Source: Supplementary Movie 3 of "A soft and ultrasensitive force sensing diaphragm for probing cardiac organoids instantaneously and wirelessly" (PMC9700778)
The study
The authors build a soft silicone (PDMS) culture well with a thin diaphragm carrying a patterned, nanocracked platinum film, whose electrical resistance changes when it is strained. They use it to record mechanical activity of human cardiac organoids, made from cardiomyocytes and endothelial cells derived from induced pluripotent stem cells (line iPS-Foreskin-2) and embedded in Matrigel. A soft PDMS probe can be lowered to bring an organoid into contact with the diaphragm.

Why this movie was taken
It is one of several recordings in which a digital microscope films an organoid on the sensor inside an incubator while the sensor signal is logged, so that optical and electrical readouts can be compared. It is a single ordinary light view, with no fluorescent marker, label, clock or scale bar. Organoids are millimetre-sized. No drug or electrical stimulation is mentioned for it. The paper does not label the structures in this view; frame interval and playback speed are not stated.

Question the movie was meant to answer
What motion, if any, can be seen optically in this organoid on the sensor, and how large and how regular is it?

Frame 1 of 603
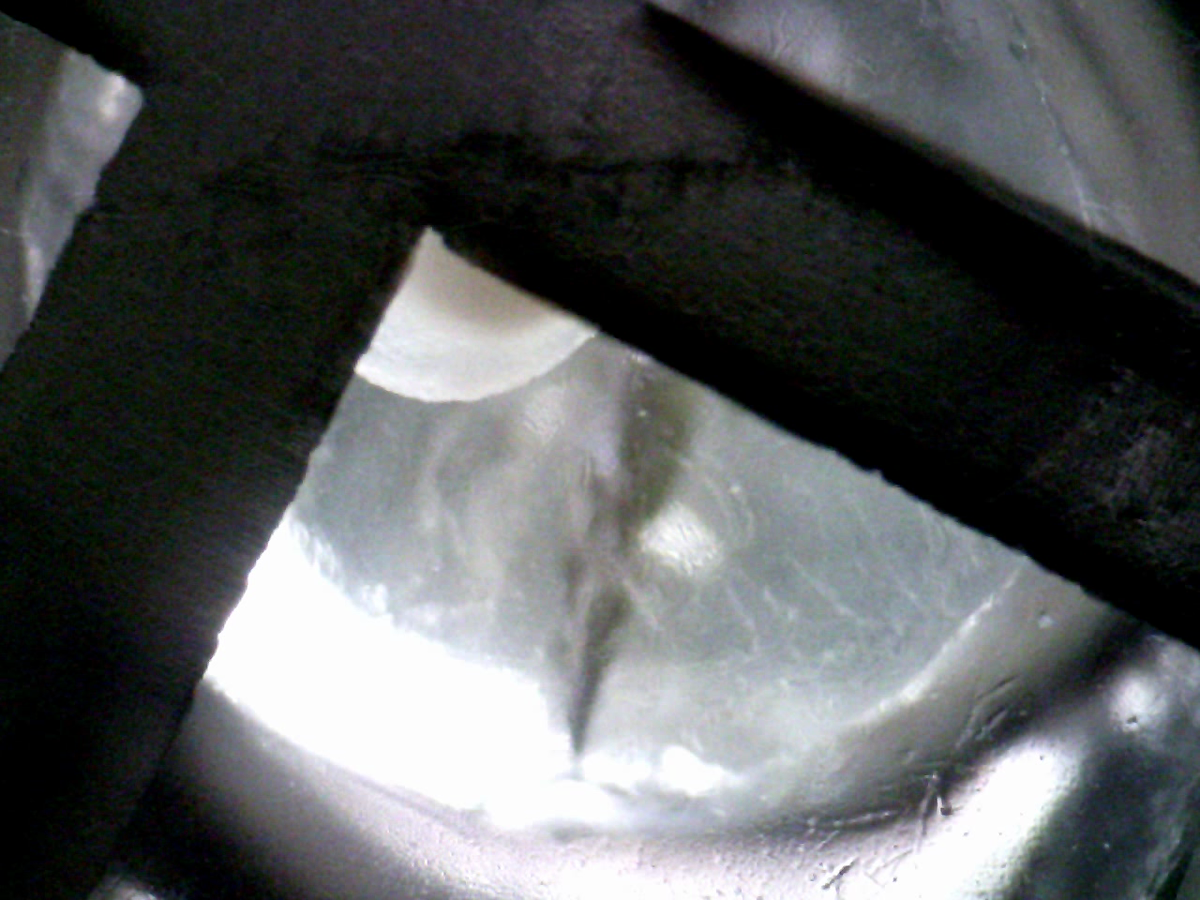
This is a human cardiac organoid, a millimetre-scale tissue of iPSC-derived cardiomyocytes and endothelial cells in Matrigel, resting in a soft well whose floor doubles as a strain gauge. In such tissues generally, pacemaker-like cardiomyocytes depolarise spontaneously, gap junctions spread the action potential, and calcium entry triggers release from the sarcoplasmic reticulum, so that actin and myosin shorten the sarcomeres together. The Matrigel and cell-cell adhesions carry that shortening to the surface and, where the tissue touches it, to the diaphragm, where strain opens nanocracks in the platinum and raises its resistance. With no drug or pacing mentioned, any rhythm should be the tissue's own, and the movie asks whether the beat is large and regular enough to see.

One frame cannot show whether the tissue is contracting or relaxed. The dense, cream, smooth-edged body partly hidden beneath the opaque bars is probably the organoid, since packed cells scatter light strongly, although a soft probe tip could look similar. The translucent, faintly stranded area around it may be Matrigel or the well floor; its strands cannot be identified as cells or vessels. Beating would be supported by repeated, recoiling displacement of the cream margin or nearby strands relative to the fixed bars; everything shifting together would instead suggest stage or fluid motion.

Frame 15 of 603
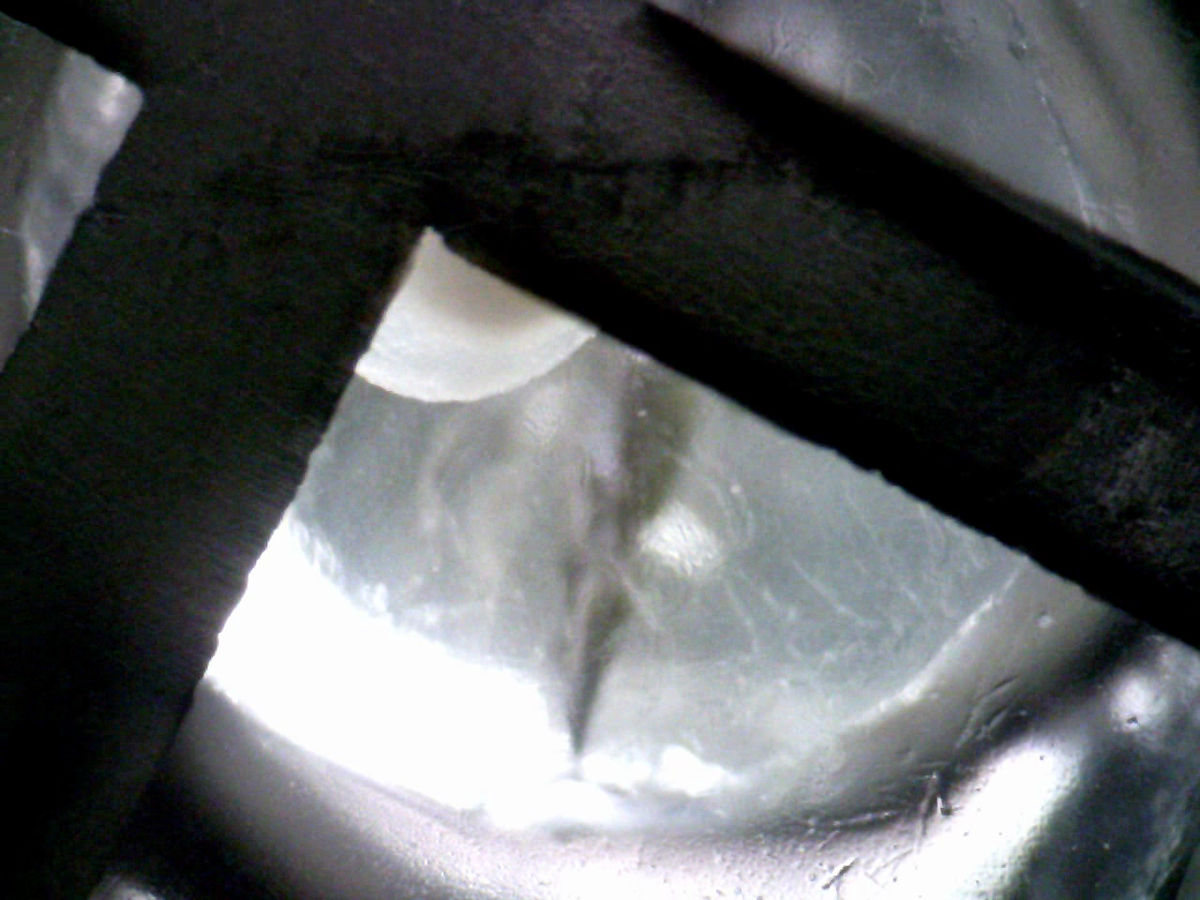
The organoid is at or close to rest over these first 15 frames: the cream body's free margin keeps its curve and its distance from the bars, and the strands around it are not drawn in. Over the first few frames the dark fold and the bright spot beside it settle by a very small amount, well under half a percent of the cream body's radius, and then stay put. That could be the last of a relaxation already under way when filming began, but the opening frames of a compressed movie can also shift this much, so I would not count it as a beat.

This stillness does not show that the cardiomyocytes are silent. In other iPSC-derived cardiac organoids a baseline of about 30 beats per minute has been measured [PMC5618030], which leaves a second or more of rest between beats, so this stretch could fall within one relaxed phase; with no stated frame interval, that cannot be checked. Shortening could also be too small to see here, be directed mainly down into the diaphragm along the viewing axis, or occur beneath the bars. For now the stretch gives a baseline: the mount is steady, so a later shift of the tissue margin against the bars would be easier to attribute to the tissue.

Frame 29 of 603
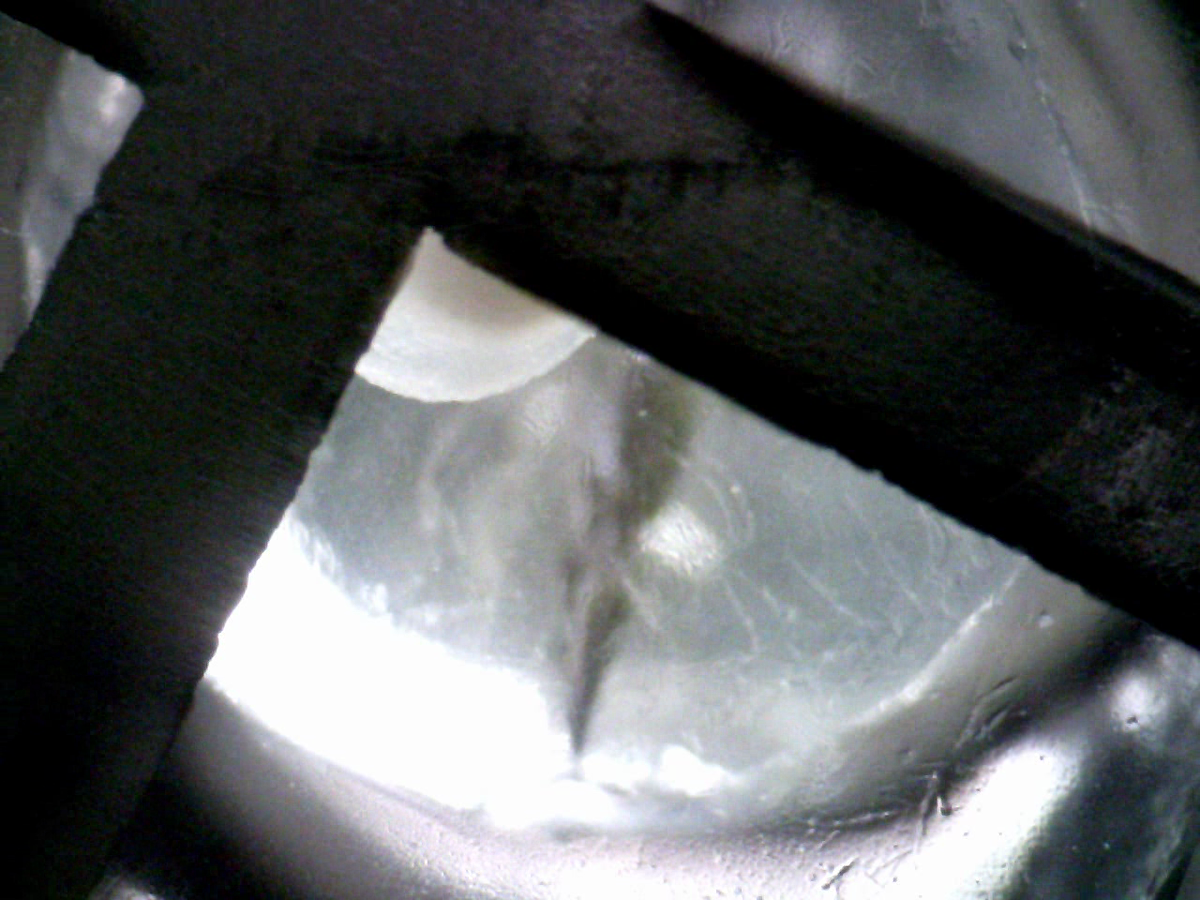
The organoid still shows no resolvable beat. The cream margin keeps its curve and its position against the bars, and the strands and the rim of the translucent area stay in register. The dark, tapering fold below the cream body and the nearby strands look slightly crisper at the end, but they do not travel and return, so I would not read this as contraction.

The quiet stretch is now about twice as long, which slightly weakens the idea of a fast, large beat visible from this angle. It does not distinguish a long diastolic pause from weak or hidden contraction. In other work, iPSC-derived cardiomyocytes are immature, with short, poorly aligned sarcomeres and low force. Here, attachment to gel or silicone could also make any contraction nearly isometric, building tension with little shortening. The strain gauge might detect that tension where the camera cannot, but no sensor trace is shown here to test this.

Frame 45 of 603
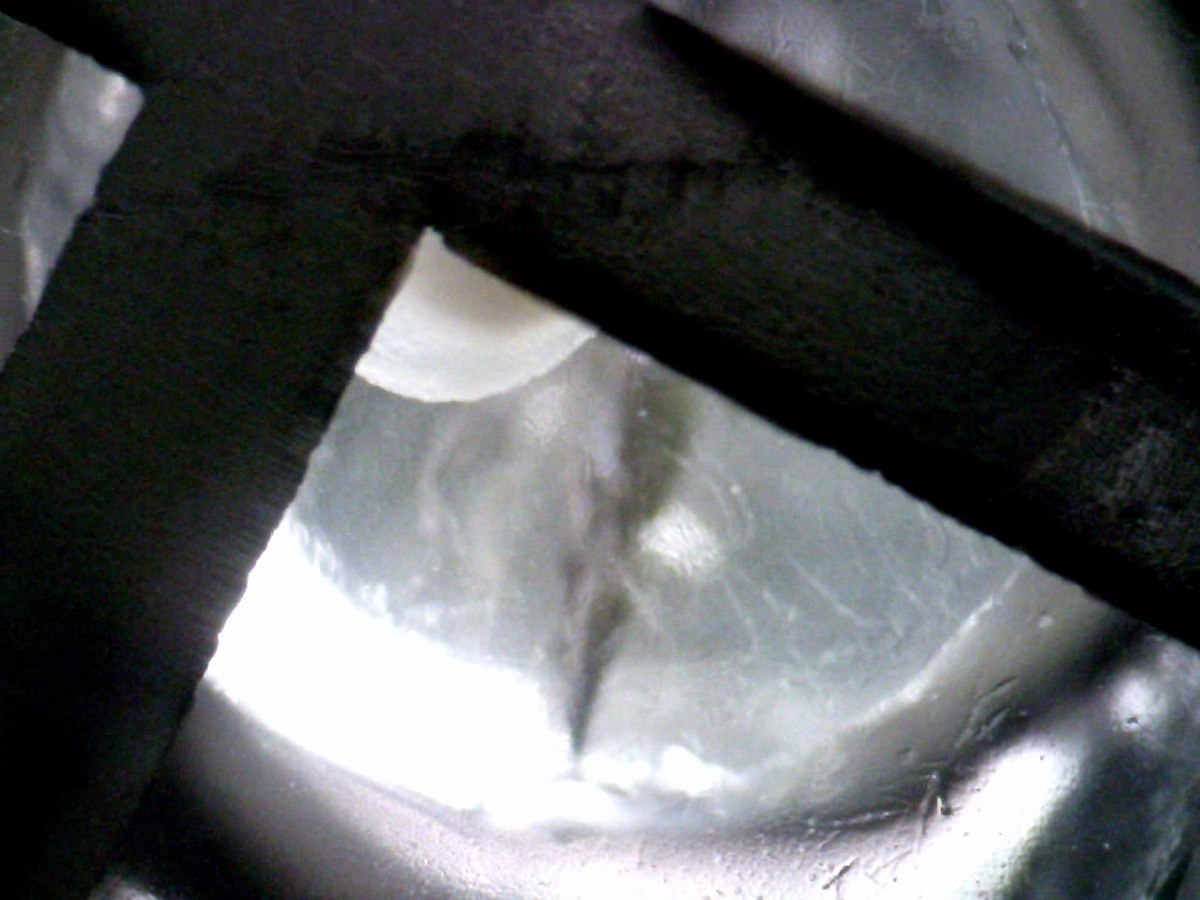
The organoid again shows no resolvable contraction. The cream body, probably the tissue, keeps its margin against the bars, and the strands farther out hold their spacing from the translucent rim and from the small fixed marks on the surrounding wall. Only slight brightness and sharpness differences remain, within flicker.

The outer strands add one point: if they lie in gel coupled to the tissue, no lateral pull large enough to see is reaching them. A shortening cardiomyocyte network would be expected to tug its surrounding matrix inward and let it spring back, but displacement falls off with distance and a stiff attachment would damp it further, so a weak or local beat remains possible. A twitch shorter than the few frames between the views compared here could also be missed. The interval therefore limits visible sideways motion without showing whether the cells are electrically active, and it gives no rhythm to measure.

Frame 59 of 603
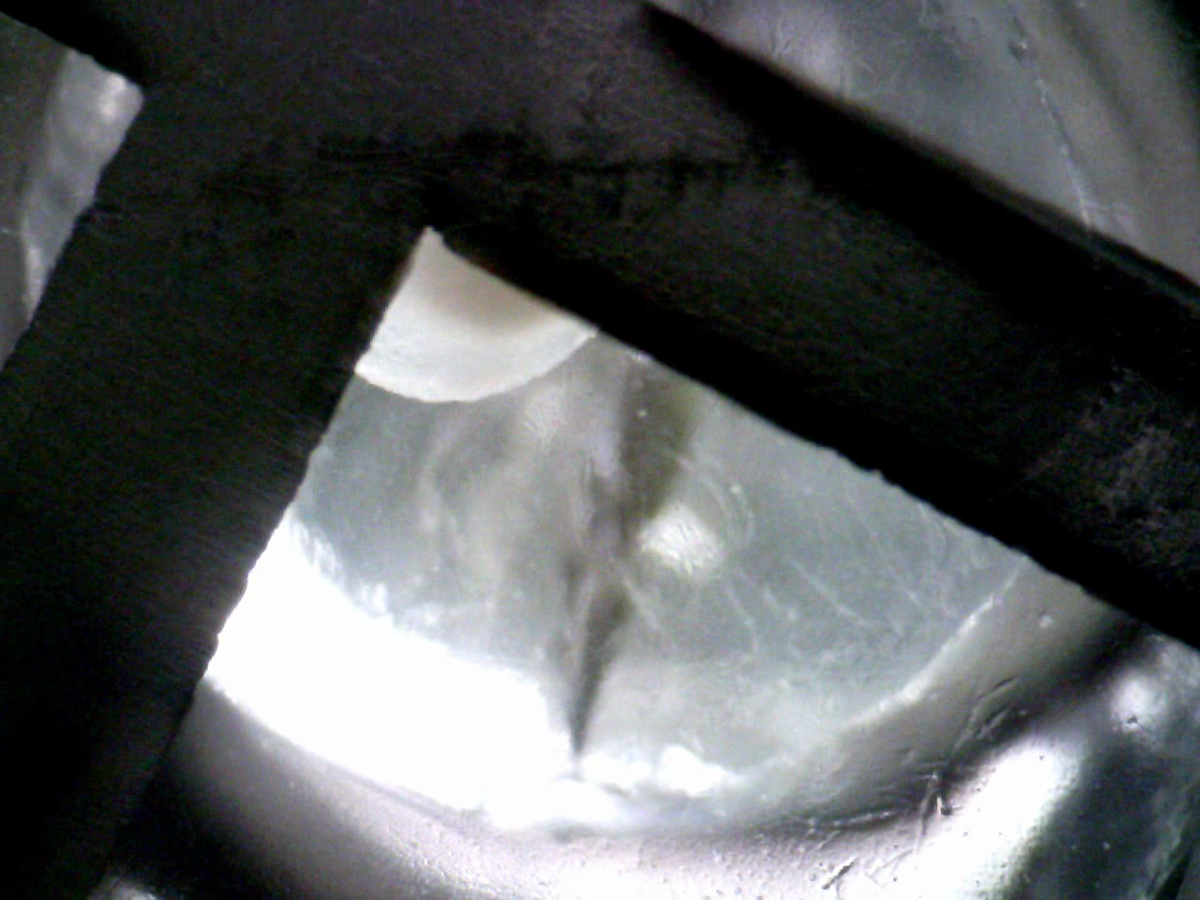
The organoid beats: between frames 45 and 59 it makes one complete contraction and relaxes. The exposed margin of the cream body draws inward beneath the bars within about four frames, by roughly 1% of the body's radius and most where it meets the right-hand bar. It then eases back over about ten frames. The boundary between the tan inner zone and the paler rim moves the same way and about twice as far or more, so the surface deforms rather than the whole body simply sliding. This makes it more likely that the cream body is living muscle. A fast rise with a slower return is what a twitch looks like: calcium release switches the sarcomeres on almost together, and they relax only as calcium is pumped back.

The dark fold and the bright spot move outward, away from the tissue, as the margin goes in, and return just after it. They are probably shadows or reflections on the well floor, so their shift suggests that the floor tilts as the tissue thickens and presses on it. Direct stretching of the floor or gel is another possibility. With only one beat there is no rhythm yet.

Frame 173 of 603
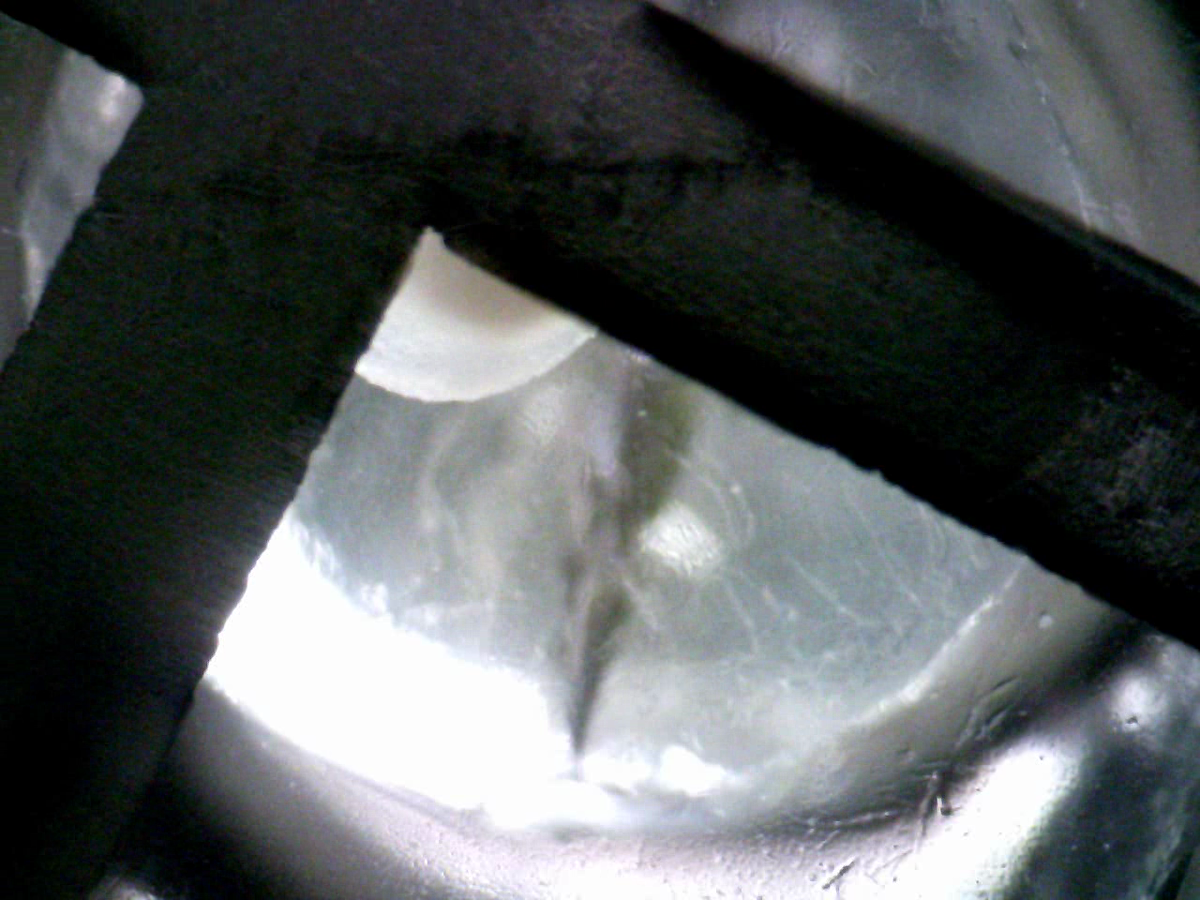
The organoid beats twice more between frames 59 and 173, with rises near frames 104 and 162, each about 57 to 58 frames after the one before. Each time the cream margin and the tan zone's boundary draw inward in about four frames and recover within about fourteen, and the fold and spot on the floor swing outward and back. The size matches the first beat to within a few percent, so much the same mass of muscle is probably recruited each time. Cells coupled through gap junctions and driven from one pacemaker site would do this.

Between beats the tissue lies still for about three-quarters of the cycle and comes back to the same position. There is no creep and no residual contracture, so the cardiomyocytes evidently clear enough calcium to relax fully before the next beat. With no drug or pacing mentioned, the rhythm is probably the tissue's own, although the movie does not show what triggers it. Frame 173 falls at the very end of the second of these relaxations and looks almost like rest.

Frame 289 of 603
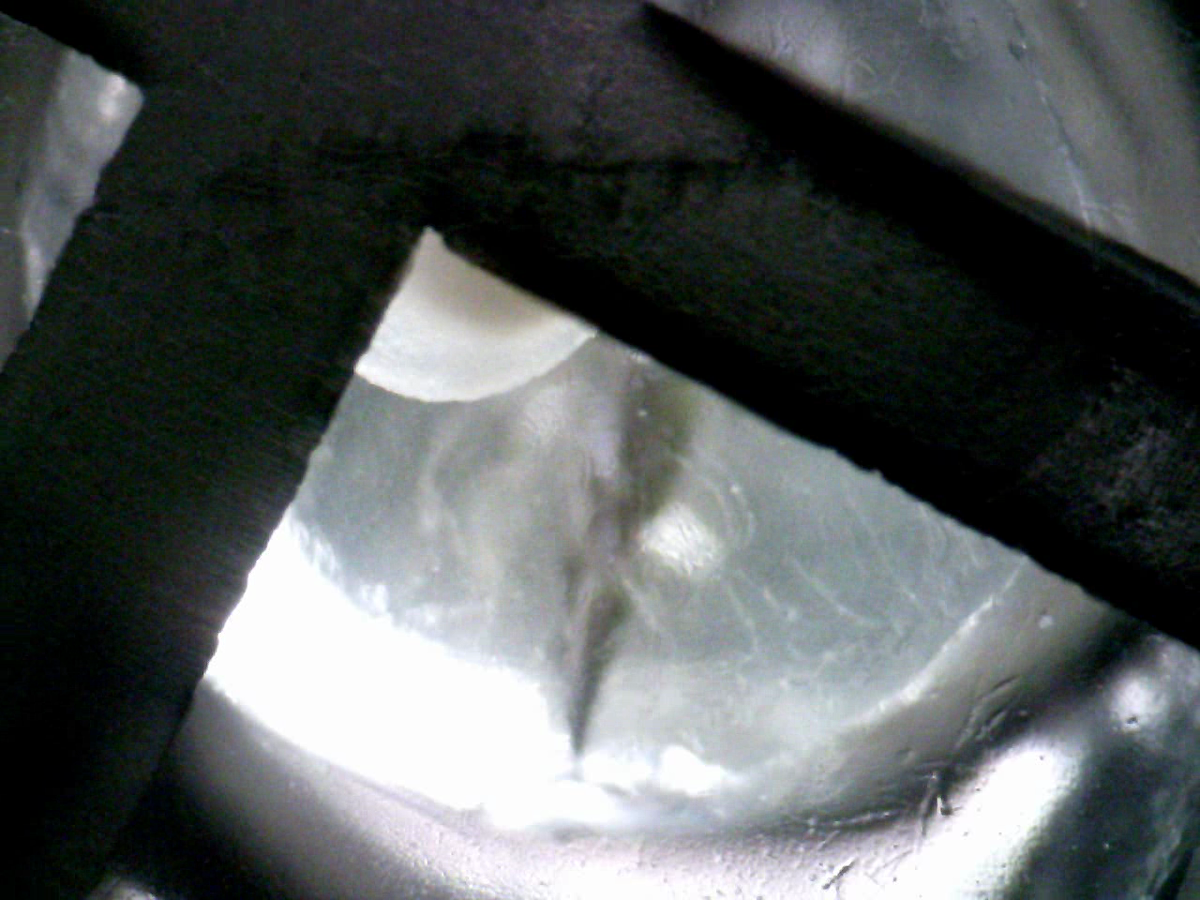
The organoid keeps beating, with rises near frames 219 and 276, again about 57 frames apart, and it is back at rest by frame 289. The inward pull of the cream margin and tan zone repeats at the same size, so neither the pacemaker interval nor the strength of contraction is drifting. Irregular calcium release or competing pacemaker sites would tend to scatter the timing, and failing excitation would drop beats; neither is seen here.

The floor responds in the same way each time. Fold and spot move outward by about 1% of the cream body's radius, starting within a fraction of a frame of the margin, but they return a frame or two later than the margin does. The lag in recovery could come from viscous gel or silicone, or from hidden tissue that relaxes after the exposed edge. Muscle keeps its volume as it shortens, so a tissue narrowing sideways should thicken and push on the floor. That is probably the motion the strain gauge would feel, though no sensor trace is shown here.

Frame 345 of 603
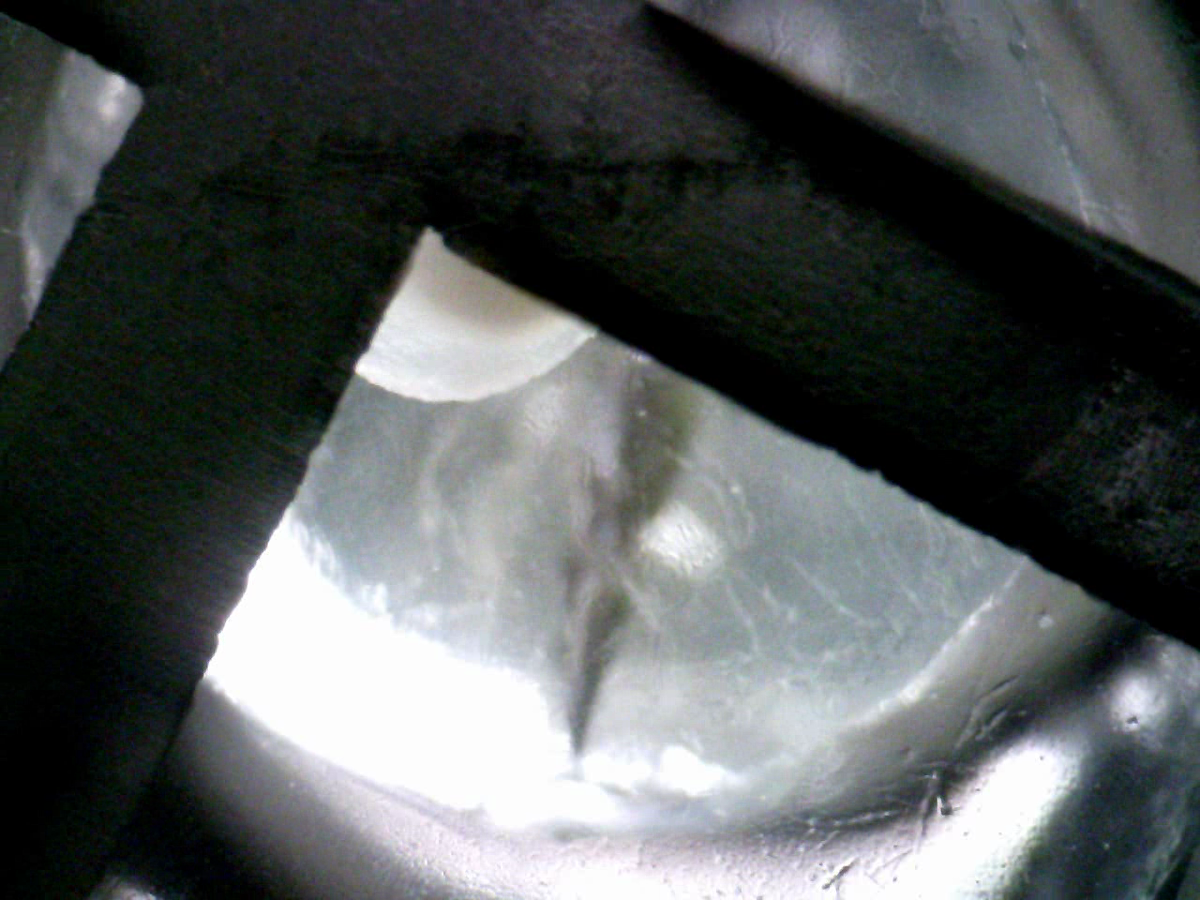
The organoid beats once in this interval, rising near frame 333, about 57 frames after the last beat and on schedule. Frame 345 catches it at the end of relaxation, which is why it looks nearly the same as the resting frames. The cream margin and tan zone have drawn inward and returned, and the fold and spot have swung outward and back, all by the same amount as before.

The material around the tissue does not get pulled in, as it would be if adherent cells were mainly dragging on their matrix. The strands and texture near the cream body shift slightly outward during beats, the effect shrinks with distance, and the far rim hardly moves. Outward movement on more than one side of the tissue fits a floor that is pressed and tilted from its middle, probably by tissue thickening between the bars and the diaphragm. Tilt of a shiny surface and true in-plane stretch look alike from above, so the depth of the push cannot be read here.

